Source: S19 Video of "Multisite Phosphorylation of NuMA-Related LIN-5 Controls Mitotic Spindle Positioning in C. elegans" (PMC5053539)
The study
The authors change phosphorylated residues of LIN-5, a NuMA-related protein that works with the motor dynein, by CRISPR/Cas9 and examine spindles and cell division in early worm embryos.

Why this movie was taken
It belongs to a set filming female meiosis in embryos with different LIN-5 forms. Here threonines 168 and 181 are replaced by aspartic acid, meant to mimic phosphorylation. The mother also carried an eGFP-tagged normal lin-5 copy, targeted by egfp RNAi (dsRNA injected about 24 h earlier, 15°C). One greyscale panel shows GFP::tubulin, which marks the meiotic spindle; mCherry::DHC-1 (dynein heavy chain) is also present but shown in a separate movie. Live wide-field imaging, 100x lens, 20°C, one frame every 10 s, 20 frames (about 3 min). Unprocessed images. Anterior is left. No scale bar or clock is visible in the frames supplied; whether this is meiosis I or II is not stated.

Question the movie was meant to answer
How do the shape, position and orientation of the meiotic spindle behave over time in an embryo with this LIN-5 form?

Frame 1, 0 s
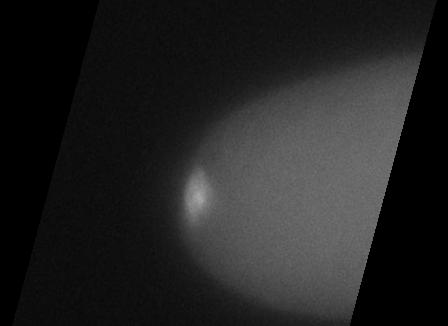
The anterior end of a just-fertilised worm embryo is finishing the egg's female meiosis, and its spindle now lies lengthwise along the cortex. GFP::tubulin is concentrated in this compact, roughly lens-shaped microtubule array with tapering ends, while the fainter cytoplasmic signal is probably mostly unassembled tubulin. Other work shows that these spindles lack centrosomes: microtubules assemble around the chromosomes and are organised into two poles by motors, crosslinkers and the severing enzyme katanin. Kinesin-1 helps bring the spindle to the cortex, where it normally lies parallel. Once the anaphase-promoting complex is active, the spindle shortens and dynein, acting with LIN-5 and ASPM-1, swings one pole to the cortex. Anaphase can then push one chromosome set into a tiny polar body, leaving almost all the cytoplasm to the egg.

The movie asks whether this sequence works when LIN-5 carries aspartates at 168 and 181, which may imitate phosphorylation only imperfectly, and when RNAi should have depleted the normal copy. The elongated, parallel spindle fits metaphase before rotation, meaning that bipolar assembly and cortical placement have so far succeeded. Chromosomes are unlabelled, so the exact stage is inferred, and meiosis I and II cannot be told apart.

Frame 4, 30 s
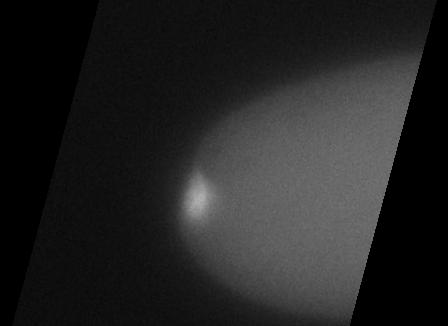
The spindle holds its metaphase-like length and place on the cortex while its tubulin signal grows. Over 30 s its length falls by only about 5%, too little to call the start of the shortening that normally precedes rotation, and it becomes slightly stouter. The end lying farther along the cortex becomes blunter without clearly drawing in, while the opposite end stays pointed. A spindle tipping slightly out of the focal plane could also blur one end in this way.

GFP::tubulin brightens by roughly an eighth in the middle, and the signal summed over the whole spindle rises about as much. Packing the same polymer into a shorter array would leave that sum unchanged, so the spindle is probably still gaining microtubules or moving into better focus. In wild-type embryos, shortening follows activation of the anaphase-promoting complex, and nothing here shows that this switch has been thrown.

The long axis still lies roughly along the cortex, and the small lean at 10 s does not build up. Dynein-driven rotation therefore has not clearly started, and it is too early to judge whether LIN-5 with the aspartates supports it.

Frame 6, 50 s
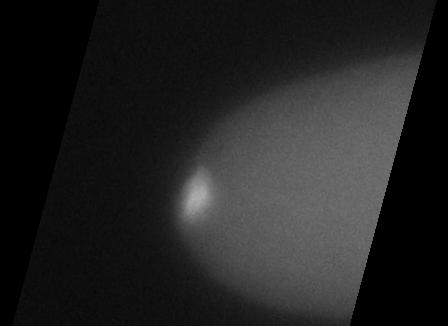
The spindle is still held lengthwise against the anterior cortex at its full length, so shortening has not begun. Its long axis pivots by a modest angle, somewhat under 10°, mostly by 40 s, and keeps that lean at 50 s. Because the cortex itself slopes the same way here, the array still lies nearly parallel to it, and neither pole is clearly being drawn in to make the spindle perpendicular. The pivot could be a small adjustment of cortical tethering or the first hint of dynein-driven rotation, and one focal plane cannot separate these from tilting in depth.

The end farther along the cortex looks somewhat more tapered again, so its bluntness at 30 s was probably a focus or tilt effect rather than a lasting change of the pole. The total GFP::tubulin signal rises by roughly another tenth while length and width hardly change, which fits a spindle still adding microtubules, though improving focus could contribute. Tubulin remains in one continuous body with no central gap, giving no sign of anaphase. The spindle is probably still before rotation, so a delay cannot yet be attributed to the LIN-5 aspartates.

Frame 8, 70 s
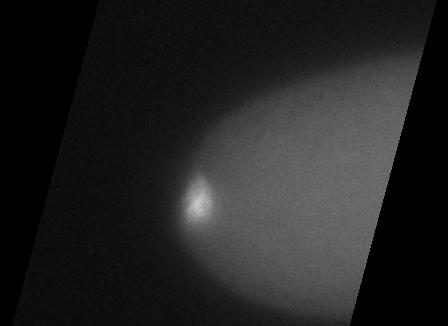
The spindle becomes slightly more compact, as it might when approaching rotation, but neither pole has clearly swung to the cortex. By 70 s it is a teardrop roughly 8% shorter than at 50 s: the end farther along the cortex is broad and blunt, while the opposite end stays pointed. Most of the change comes from the pointed end moving along the cortex more than the blunt end does, so the whole array also slides a little along its attachment. A broad end could also be a pole tilting in depth.

GFP::tubulin brightens at its peak by about a tenth, most strongly toward the broad end, while the signal summed over the spindle rises only about half as much. Closer packing of the microtubules probably accounts for part of the gain, with some polymer addition or better focus for the rest.

The lean seen at 40–50 s is largely undone by 60 s and is still absent at 70 s, which argues that it was a reversible shift of a cortically held spindle rather than the start of sustained rotation. The microtubule body remains continuous, with no midzone gap that would suggest anaphase. Whether dynein can rotate this spindle with the aspartate form of LIN-5 is therefore still open.

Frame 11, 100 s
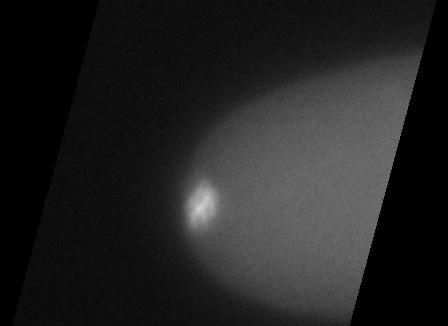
The spindle leans again by about 90 s, with the pole farther along the cortex staying against it while the opposite pole tips slightly toward the cytoplasm. This could be the start of dynein-driven rotation. But the cortex slopes the same way here, so the array remains closer to parallel than perpendicular, and the lean does not grow from 90 to 100 s and may already be easing. Together with the earlier lean that righted itself, this suggests a spindle rocking on its cortical attachment, though tilting in depth could contribute.

The spindle has not kept shortening: its length at 100 s is about what it was at 70 s. By 90 s the blunt end is tapered again, so the teardrop shape was probably at least partly a tilt or focus effect. GFP::tubulin continues to brighten modestly and now forms an oblique brighter streak within the body, probably denser microtubule bundles, perhaps alongside unlabelled chromosomes. With no midzone gap, anaphase is not evident, and rotation with this LIN-5 form remains unproven.

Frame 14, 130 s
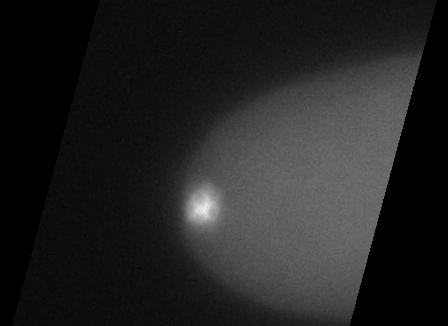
The spindle now shortens in earnest, the step that in wild-type embryos follows activation of the anaphase-promoting complex and accompanies or precedes rotation. Over 30 s it loses about a sixth of its length, step by step, going from an elongated, tapered body to a nearly round one: both ends along the cortex retract, while its width toward the cytoplasm grows only slightly. The GFP::tubulin peak rises by about 15%, more than the signal summed over the whole spindle, which changes much less. This fits microtubules packed into a smaller volume; in tomograms of wild-type spindles, microtubule density also rises early in anaphase while total polymer stays nearly constant (PMC8225387). Unlike the earlier small and reversible changes, this shortening builds through successive frames and goes further.

The body is still about a fifth longer along the cortex than across it, so what remains of the long axis stays close to parallel, though individual poles can no longer be picked out. A short spindle midway through dynein-driven rotation could look almost as round, as could one turning toward the viewer and seen nearly end-on. The array stays against the anterior cortex, so its attachment persists. No midzone gap has opened, and perpendicular alignment is not shown for this LIN-5 form.

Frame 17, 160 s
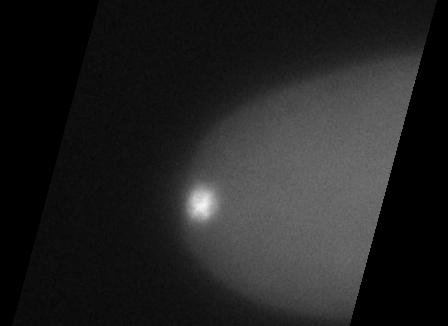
The spindle keeps compacting, but more slowly, and it now looks like the short, barrel-like array that normally precedes anaphase. It shortens by roughly another tenth, its edge facing the cytoplasm draws in, and the outline becomes smaller and smoother by 160 s. GFP::tubulin gets still brighter at its peak and spreads more evenly through the body, fitting dense packing of the remaining microtubules, but the signal summed over the spindle dips slightly, so some polymer is probably being lost as well. Bright strands that seem to cross at 140–150 s may be overlapping bundles, but they are too blurred to mark the poles.

The body remains slightly longer along the cortex than across it, so nothing shows that it has turned perpendicular. Yet a spindle this short can rotate with little change in outline: in the wild-type recording of this set, two bright dynein caps mark the poles at about this length, and their axis then turns while the tubulin stays nearly round. In the dynein recording of the present embryo, the motor is spread over the spindle without distinct caps, so it does not reveal the poles. The spindle stays at the anterior cortex with no midzone gap, so anaphase is not evident and the effect of the LIN-5 aspartates on rotation remains unresolved.

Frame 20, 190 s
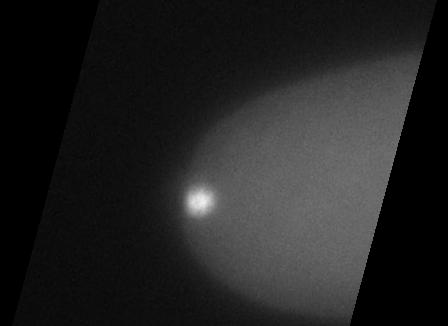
The spindle loses the last of its elongation along the cortex and ends the movie as a compact, almost round array. Its length along the cortex falls steadily, by about a sixth over these 30 s, while its depth toward the cytoplasm stays about the same. GFP::tubulin keeps its peak brightness, but the signal summed over the shrinking spindle falls by roughly 10–20% while the cytoplasmic signal holds steady. Bleaching therefore does not explain the fall, and the spindle is probably losing polymer as it shortens, although a shift in focus could add to it. A short, barrel-shaped spindle turning its axis away from the cortex would also look shorter along it, and a spindle seen end-on would look round; without two resolvable poles these cannot be separated.

In the wild-type recording of this set, dynein has gathered into two caps and their axis has turned by the time the spindle is this short. The dynein recording of the present embryo shows no distinct caps up to 190 s, which hints at weaker dynein loading at the poles, though its signal is faint.

The spindle remains at the anterior cortex, and no midzone gap or separating halves appear, so the recording stops before visible anaphase. With this LIN-5 form, cortical attachment and marked shortening occur, but perpendicular alignment is neither shown nor excluded. Polar-body formation lies beyond the recording, so its outcome is unknown.

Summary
The C. elegans egg uses a small, centrosome-free meiotic spindle to discard chromosomes into polar bodies. In other work, the spindle lies parallel to the cortex, shortens once the anaphase-promoting complex is active, and is rotated by dynein with LIN-5, so that anaphase sends one chromosome set outward.

Here the GFP::tubulin spindle is elongated and parallel to the anterior cortex at 0 s. Until 100 s it stays at the cortex, leaning and partly righting itself, sliding a little along the cortex and losing less than a tenth of its length, while its total tubulin signal rises. From 100 s it shortens persistently: by about a sixth to 130 s, when it is nearly round, more slowly to 160 s, and by about another sixth to 190 s, when its length along the cortex is roughly 40% below the start. Total tubulin signal falls over the last 40–50 s, so polymer loss probably joins inward pole movement; rotation would also reduce this length. No midzone gap opens, so the movie ends before visible anaphase.

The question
Partly answered. Position is clear: the spindle stays at the anterior cortex in every frame. Shape is fairly clear: it is elongated through 100 s, rounder at 130 s and compact at 190 s. Orientation is clear early, when the long axis is parallel or slightly leaning (0, 50 and 100 s), and only weakly readable, still close to parallel, from 130 to about 170 s. At 190 s there is no long axis left and no poles can be resolved, so perpendicular rotation is neither shown nor excluded. The paper's wild-type recording shortens to a similar length over a similar 90 s, and its tubulin outline is just as round while it turns; only its two dynein caps reveal the rotation. Such caps are not distinct in the dynein recording of this embryo, nor in the LIN-5-depleted one. The spindle with aspartate-substituted LIN-5 can therefore shorten while held at the cortex, but one embryo per condition, with unverified depletion of normal LIN-5, cannot establish what the substitutions do.

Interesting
1. The spindle leans, partly rights itself and leans again between 40 and 100 s. Its cortical attachment may be flexible, or opposing forces may act before sustained rotation; the wild-type spindle also changes its lean, so the aspartates need not be the cause. Confidence is low because tilt could mimic this; fast three-dimensional imaging with labelled poles, with and without dynein or kinesin-1 depletion, would test it.

2. Length changes little until 100 s, then falls in nearly every frame to the end. A switch-like trigger, such as anaphase-promoting complex activation, could explain this onset. Confidence is moderate for the timing in projection and low for the cause; three-dimensional pole-to-pole measurements after blocking the complex or katanin would test it.

3. Total GFP::tubulin signal rises by about half up to 100 s, changes less while shortening starts, then falls after about 150 s. This suggests microtubule gain, then packing, then loss, and the wild-type signal also rises and then falls as its spindle shortens. Confidence is moderate for the sequence in projection and low for the cause, since focus could contribute. Integrated fluorescence through the whole spindle volume would separate conserved from lost polymer.

4. Dynein stays spread over this spindle at lengths where the wild-type spindle has dynein caps. The aspartates may weaken dynein loading at the poles and so rotation. Confidence is low, with one faint recording; brighter dynein imaging through anaphase in many embryos would test it.

